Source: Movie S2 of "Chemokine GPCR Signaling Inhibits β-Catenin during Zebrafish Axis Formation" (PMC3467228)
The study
The authors raise or lower the levels of the chemokine receptor Ccr7, a G-protein coupled receptor, and its ligand Ccl19.1 in early zebrafish embryos, and test what they do in axis formation, β-catenin regulation and calcium signalling.

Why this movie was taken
It is one of three example calcium recordings (control, Ccr7 overexpression, Ccr7 morpholino). This embryo overexpresses Ccr7 from injected RNA (dose for this movie not given). Embryos were also injected at the one-cell stage with Calcium Green-1 dextran (brighter when calcium rises) and Tetramethyl-Rhodamine dextran (calcium-insensitive reference). The frames appear to be a green and red overlay of these two dyes, though the caption does not give the colours. Single panel: a live dechorionated blastula, confocal, focused on the superficial cell layer. Recordings began at about the 256- to 512-cell stage (2.5 to 2.75 h after fertilization). The caption gives 8 min of real time; with 80 frames that is about 6 s per frame, but the methods say 8 to 10 s, so the interval is unsure. No printed clock or scale bar.

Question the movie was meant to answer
Does calcium change over time in the superficial cells of this embryo, in which cells, and how often?

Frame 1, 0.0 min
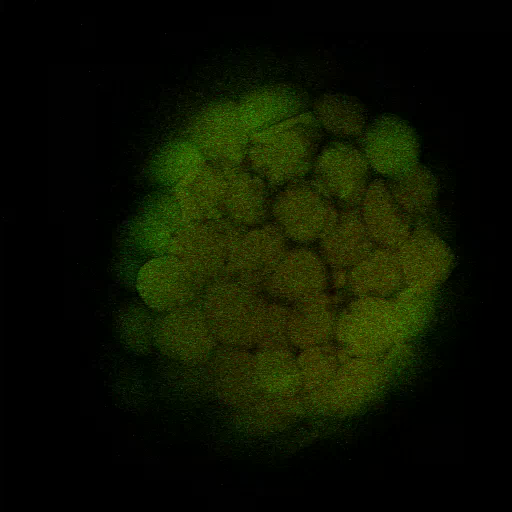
These are the superficial blastomeres of a zebrafish blastula, the outer sheet that is becoming the enveloping layer, at a stage when cells still divide roughly every 15 minutes, largely on maternal supplies. In other work, such cells produce brief, sporadic calcium rises: G-protein-coupled signalling generates IP3, which opens ER channels, and pumps then return cytosolic calcium to rest within tens of seconds. Ccr7 is a receptor that could feed this pathway, and calcium release has been linked to restraint of β-catenin, the maternal signal that sets up the dorsal axis. Because this embryo carries extra Ccr7, the recording tests whether its cells fire, which ones, and how often.

At this moment most cells appear to be near rest: across the centre, rounded blastomeres share a similar, modest balance of Calcium Green to rhodamine, with dark clefts between them. Several cells toward the edge of the cell cap, including one rounded cell standing apart from its neighbours, have relatively more Calcium Green signal, so they may be in a calcium rise. A single frame cannot settle this, since uneven dye inheritance or the embryo's curvature could also shift the balance. A real transient should fade within a few frames while the neighbours stay steady.

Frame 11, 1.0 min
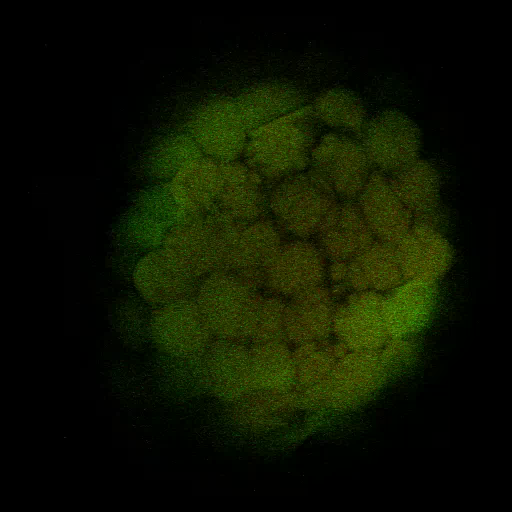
Calcium is rising and falling in individual superficial cells while most of their neighbours stay near rest. The rounded cell standing apart near the edge loses its excess Calcium Green signal gradually, coming close to its neighbours' balance by 1.0 min. That supports a real transient ending there, probably as SERCA and plasma membrane pumps clear the cytosol, although the decline took most of a minute, slower than I predicted.

Near the lower left margin a cluster rises in succession: an edge cell from about 0.2 min, the next cell along the margin sharply near 0.5 min, and a dim cell beyond them near 0.6 min. The cell just inside them is also rising by 0.8 min. This could be calcium or IP3 passing between cells, or independent firing; one sequence cannot separate them. A small cell beside the cluster has more Calcium Green than its neighbours throughout, so it is not visibly firing.

On the opposite flank a marginal cell brightens from about 0.3 min, but its rhodamine brightens too and the balance gains only about a tenth, so focus explains much of it. The persistently Calcium Green-rich left edge may likewise reflect curvature or dye load. Whether extra Ccr7 drives this firing requires the control recording.

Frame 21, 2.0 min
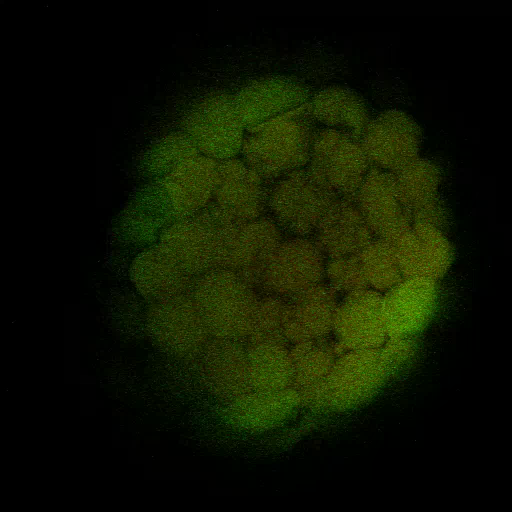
Marginal cells keep raising calcium one at a time while most central cells stay near rest. At the lower margin, a cell that was dull at 1.0 min gains Calcium Green signal from about 1.3 to 1.5 min and peaks near 2.0 min, when its balance with rhodamine is up by about a half. It borders the small, steadily Calcium Green-rich cell, but other adjoining cells do not follow, and no wave crosses the sheet.

Farther inward, the cell bordering the lower-left cluster peaks near 1.4 min, about a third above its starting balance while its rhodamine hardly changes, then fades. Activity is therefore not strictly marginal, and a signal handed inward from the cluster is plausible, perhaps as IP3 through junctions.

The flank cell keeps brightening, but its rhodamine rises alongside and its balance stays nearly flat, as does its inner neighbour's. A curved edge coming into focus, or a large dye load, fits this better than sustained calcium release. An upper-left edge cell gains Calcium Green relative to rhodamine from about 1.7 min; its rhodamine is weakening there, so a focus change remains about as plausible as firing.

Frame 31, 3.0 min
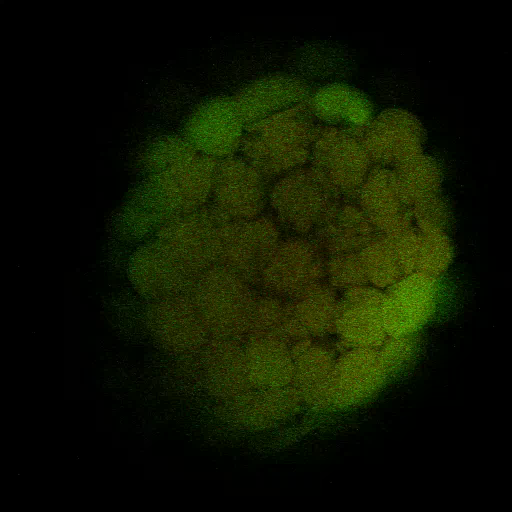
Calcium rises now appear one after another in three cells along the upper margin, while the cells just inside them stay near rest. The elongated cell peaks at about 2.3 min and then fades. The rounder cell beside it strengthens by 2.5 to 2.7 min and is still raised at 3.0 min. The cell on the elongated cell's other side is dull until about 2.5 min, then climbs steeply. Rhodamine hardly changes in any of the three, so these are real rises rather than the focus change I allowed for there.

The order would fit a signal spreading both ways from the elongated cell, perhaps IP3 or calcium through junctions, but neighbours firing independently remains plausible. Calcium climbs throughout the third cell and only slightly more at its far end, too little to place a release site. Two dim, deeper cells beyond the rim also gain Calcium Green late, one above the third cell and one outside the flank cell, so activity reaches cells below the focal plane.

The lower-margin cell has lost about half its excess by 2.5 to 2.8 min and is near rest at 3.0 min, a transient of a little over a minute, probably ended by pumps. The flank cell stays bright in both dyes with an unchanged balance.

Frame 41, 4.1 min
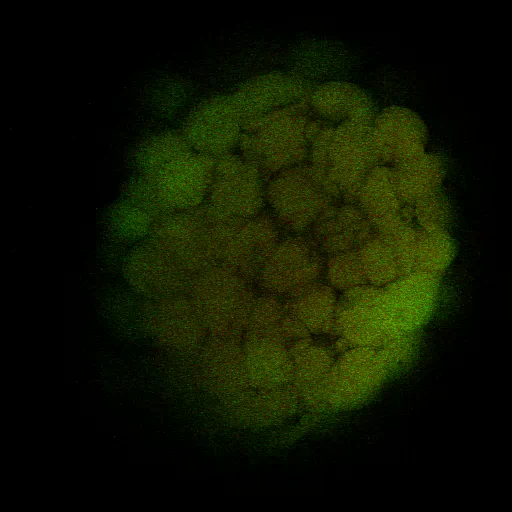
The upper-margin calcium rises end as new ones begin along the left margin, so firing shifts among cells while the centre stays near rest. The cell that climbed last falls quickly, losing most of its Calcium Green excess by about 3.5 min; its rounder counterpart declines more gradually until about 3.8 min. These rises last from about 0.7 to 1.6 min, probably ended by pumps and falling IP3. The deeper cells outside the rim peak near 3.1 to 3.2 min and then decline, so they behave like the superficial ones.

A small left-edge cell brightens from about 3.5 to 3.7 min and stays modestly raised. A larger cell just inside the margin then rises late, clearly by 4.1 min, while the cell on its inner side barely changes. The gap between the two sites favours separate firing over a spreading wave, though an unseen relay is possible.

On the opposite flank, the bright cell and its inner neighbour keep the same balance of the two dyes even as their shared border blurs, so neither shows a new rise. The edge cell on the flank cell's far side begins to gain Calcium Green by 4.1 min.

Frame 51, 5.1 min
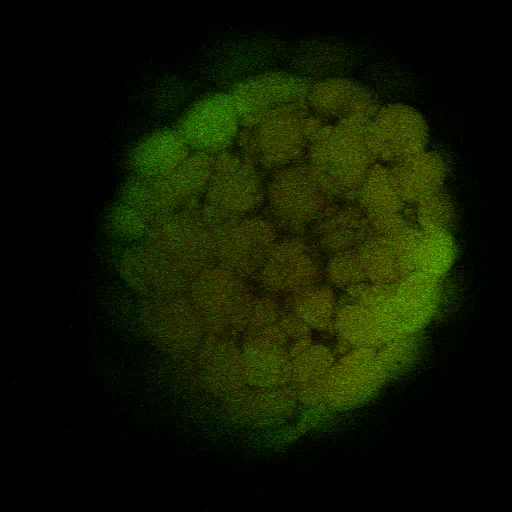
A calcium rise now steps from cell to adjoining cell along the upper-left margin. The large cell just inside the edge fades from about 4.4 min, while its outer neighbour climbs and peaks near 4.8 to 4.9 min. The next rounded cell jumps between 4.6 and 4.8 min and is still high at 5.1 min, when the elongated cell beyond it is brightening. The four half-rises fall at about 3.9, 4.3, 4.7 and 5.0 min, a steady step of 20 to 25 s per cell, which favours a short-range relay more than the independent firing I preferred for the left margin, perhaps by IP3 through junctions or a secreted signal. Inner neighbours do not follow, so any coupling is selective or they are less excitable.

The rounded and elongated cells appear to be the pair that rose at 2 to 3 min; if so, marginal cells can refire after a few minutes.

On the opposite flank, the far-side edge cell rises by about half, peaks near 4.9 min and is declining by 5.1 min. The bright flank cell beside it keeps its usual dye balance before and during this rise, so nothing here shows a handover between them.

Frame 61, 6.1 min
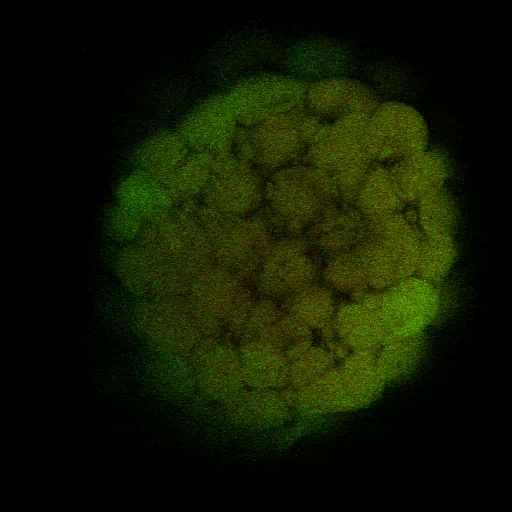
The upper-left relay runs out as calcium falls in much the same order in which it rose. The outer cell is near its inner neighbours' level by about 5.8 min, and the rounded cell loses most of its excess by 6.1 min. The elongated cell peaks near 5.4 min and then fades, and the cell beyond it does not follow. Pumps and falling IP3 probably end each rise.

A left-edge cell on the outer cell's other side climbs from about 5.5 min, peaks near 5.9 min and remains raised. It starts as the outer cell is already declining, so this is weaker evidence for a relay; independent firing fits as well.

The lower-left cluster that fired in the first minute now fires again. The dim outermost cell rises first, from about 5.6 to 5.9 min, and two adjoining cells are climbing by 6.1 min. The order differs from the first round, when this cell came last, so the cluster has no fixed pacemaker that the movie shows.

On the opposite flank, the far-side edge cell returns near rest by about 6 min. Just beyond the upper margin, the deeper cell that rose near 3.2 min brightens again by 6.1 min.

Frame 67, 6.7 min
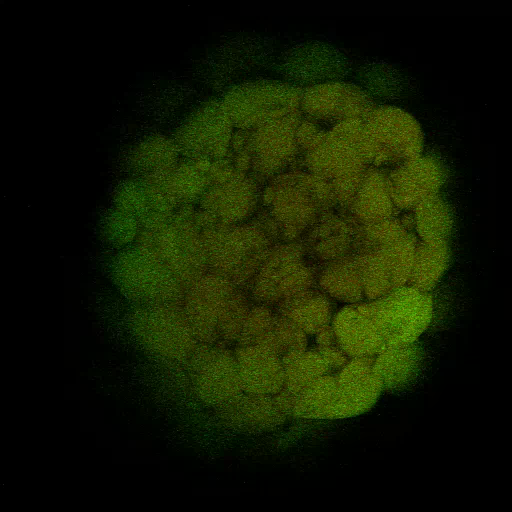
The lower-left sequence travels up the left margin while firing at the upper-left winds down and the centre stays near rest. The two adjoining lower-left cells peak at about 6.3 to 6.4 min. The larger left-edge cell next to them is half risen by about 6.4 min, and the cell just inside that one is climbing by 6.7 min. With the dim cell that began this near 5.6 min, at least five cells rise in neighbour order at roughly 20 to 30 s per step, while rhodamine changes little in the last two. This supports a short-range relay like the upper-left one, perhaps by IP3 through junctions or a secreted signal.

The left-edge cell that peaked near 5.9 min has lost about half its excess by 6.7 min, and the elongated cell keeps fading, probably as pumps outpace falling release.

The flank cell keeps its usual dye balance; its inner neighbour gains slightly late, and their sharper outlines reflect the sheet moving into focus. Beyond the upper margin, the deeper cell peaks near 6.3 min and a second one beside it rises by 6.7 min. The second gains Calcium Green faster than rhodamine, so firing is more likely than movement into view.

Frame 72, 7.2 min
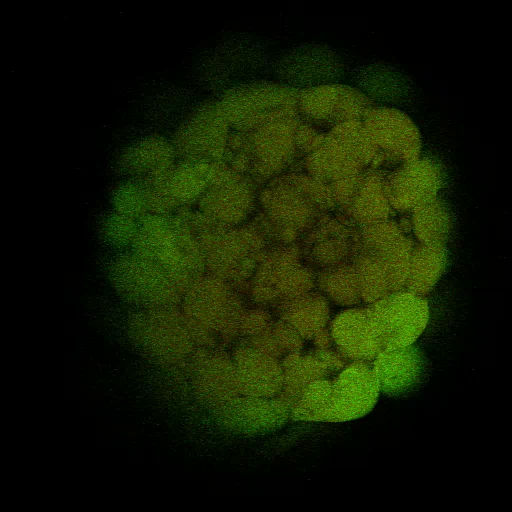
A lower-margin cell fires strongly, and calcium then rises in the cells around it in order of contact, while central cells stay near rest. The two-lobed cell jumps between 6.7 and 6.9 min and is highest by about 7.0 min. Its edge neighbour toward the flank, the lower-margin cell on its other side and the flank cell's inner neighbour are half risen within about 10 s of one another, near 6.9 min. The flank cell itself follows near 7.0 min, its first clear rise in balance since the opening minute. This order favours a short-range relay from the two-lobed cell in both directions along the rim and one cell inward, perhaps by IP3 through junctions. The two lobes rise together, as expected of shared cytoplasm, so a dividing cell or recent sisters is plausible, and division-linked calcium is an alternative to sporadic firing.

If identities hold, the lower-margin cell is the one that fired at 2.0 min, refiring after about five minutes. The flank-side edge neighbour had shown no earlier clear rise.

Separately, the left-margin sequence reaches the cell just inside the large left-edge cell, which stays raised. Beyond the upper margin, the second deeper cell peaks near 6.9 min.

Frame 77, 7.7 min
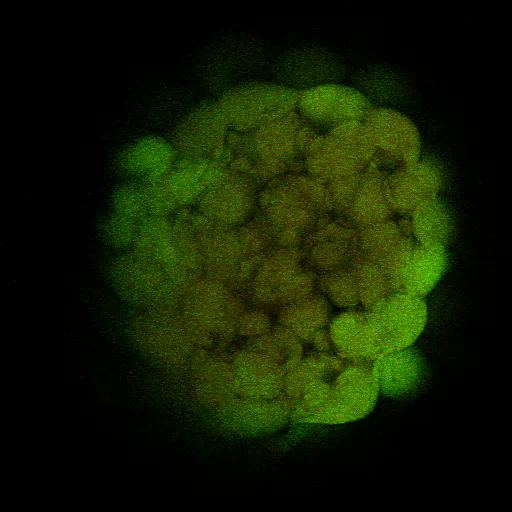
Calcium firing extends along the rim past the flank cell, while other marginal sites rise within about 20 s and the centre stays near rest. The edge cell on the flank cell's far side climbs from about 7.4 min and is strongly raised by 7.6 to 7.7 min; the next cell along is also rising. The flank cell's own rise preceded this by about 25 s, so the two-lobed cell, its edge neighbour or flank pair, and the far-side cells form one rim sequence lasting about 50 s. That is the step expected of a relay through junctions or a secreted signal, although independent firing is not excluded. The far-side cell is the one that peaked near 4.9 min, so it refires after about three minutes.

A rounded upper-left cell jumps at 7.4 min and peaks near 7.5 min, shortly after the cell just inside it had risen. It appears to be the outer cell of the earlier relay, and that inner cell led it then too. An upper-margin cell rises by 7.7 min, too far away for direct spread. The two-lobed cell declines slowly, probably as pumps catch up.

The flank cell and its inner neighbour rise together around a shared notch, but a border divided them at 2 to 3 min and the flank cell's balance remains higher, so shared cytoplasm is not shown.

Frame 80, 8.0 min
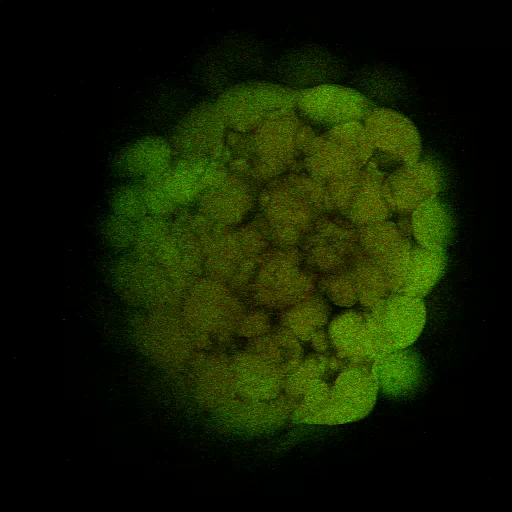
Calcium is still raised at several separate places on the rim as the recording ends, while most central cells stay near rest. On the flank, the far-side edge cell is already declining by 7.9 to 8.0 min as the next cell along continues to brighten, so the rim sequence is still moving outward from the two-lobed cell. The upper-margin cell is near its highest level, and the elongated cell beside it gains a little Calcium Green by 8.0 min; rhodamine also rises there, so a new rise is only possible. The upper-left outer cell fades slowly, and the cell just inside it holds the level it reached first, which shows that signals do not stay strictly on the rim.

The flank pair and its lower edge neighbour dim slightly, probably as pumps gain on release.

Over the recording, this embryo's superficial cells fire mostly at the visible rim, typically for about a minute. They often fire in neighbour order, and several probably do so again after about 2.5 to 6 min. Rises become more frequent in the last two minutes, although more cells also come into focus. The rim bias could partly reflect curvature, and attributing the firing to extra Ccr7 still requires the control.

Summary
Superficial blastomeres of this Ccr7-overexpressing embryo raise calcium cell by cell, often in the order in which they touch, and pumps probably return it to rest as release falls. From other work, such transients are found mainly in the enveloping layer, and Wnt5b drives blastula calcium release through G proteins (PMC2900303), a route Ccr7 could share; the movie shows only calcium. An isolated edge cell is raised at 0.0 min and near rest by about 1.0 to 1.3 min. A lower-left cluster fires in the first minute. Upper-margin cells rise in staggered order at 2 to 3 min. A rise steps through four adjoining upper-left cells from 3.9 to 5.0 min, about 20 s per cell. The lower-left cluster refires from 5.6 min and the rise travels up the left margin until about 6.7 min. A two-lobed lower-margin cell fires near 6.8 min, and its neighbours, the flank cell and the edge cells beyond follow by 7.5 min. Most completed rises last about a minute. Central cells mostly stay near rest, and no wave crosses the sheet. Times assume 6 s per frame; true durations could be up to 1.7 times longer.

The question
Yes: calcium clearly changes over time. Individual cells gain and lose Calcium Green by a third to more than a half while rhodamine changes little, which shared dye or focus changes explain poorly. Compare the isolated cell at 0.0 and 3.0 min, the upper margin at 3.0 and 5.1 min, and the lower margin at 5.1 and 7.2 min. Active cells lie mostly at the visible rim, with a few one cell inward and some deeper ones just outside. About thirty rises occur in 8 min, roughly one every 15 s somewhere in view, and more often in the last two minutes. About ten cells probably fire again after 2.5 to 6 min. Cell identities, frame interval and edge optics limit the precision. The companion control recording shows one clear rise in 5 min, and the morpholino recording none that passes the same test in 4 min. That direction fits more firing with extra Ccr7, but these are single embryos with different focus and dye brightness, so the effect is not established here.

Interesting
1. Adjoining cells often fire in succession (3.9 to 5.0 min, 5.6 to 6.7 min, 6.8 to 7.5 min), which could mean local coupling through junctions or a secreted signal. Confidence is moderate, because chance clustering in a busy rim is possible. Compare neighbour delays with shuffled timings, then block gap junctions or uncage IP3 in one cell.

2. The lower-left cluster fires twice, about five to six minutes apart, but in a different order (0.3 to 0.8 and 5.6 to 6.1 min). Any relay there may start from whichever cell reaches threshold first rather than from a fixed pacemaker. Confidence is moderate to low, because only two rounds are seen and the outermost cell is dim. Record longer with a membrane label and map the starting cell in each round.

3. Rim cells fire while central cells stay mostly quiet, which could reflect differences in excitability or receptor level. Confidence is low, because curvature raises the Calcium Green share at the edge, though not repeatedly. The bright flank cell shows the hazard: for most of the recording it is bright in both dyes with a steady balance, and it rises clearly only near 7.0 min. Image from several angles with light-sheet microscopy, map Ccr7, and uncage IP3 in central cells.

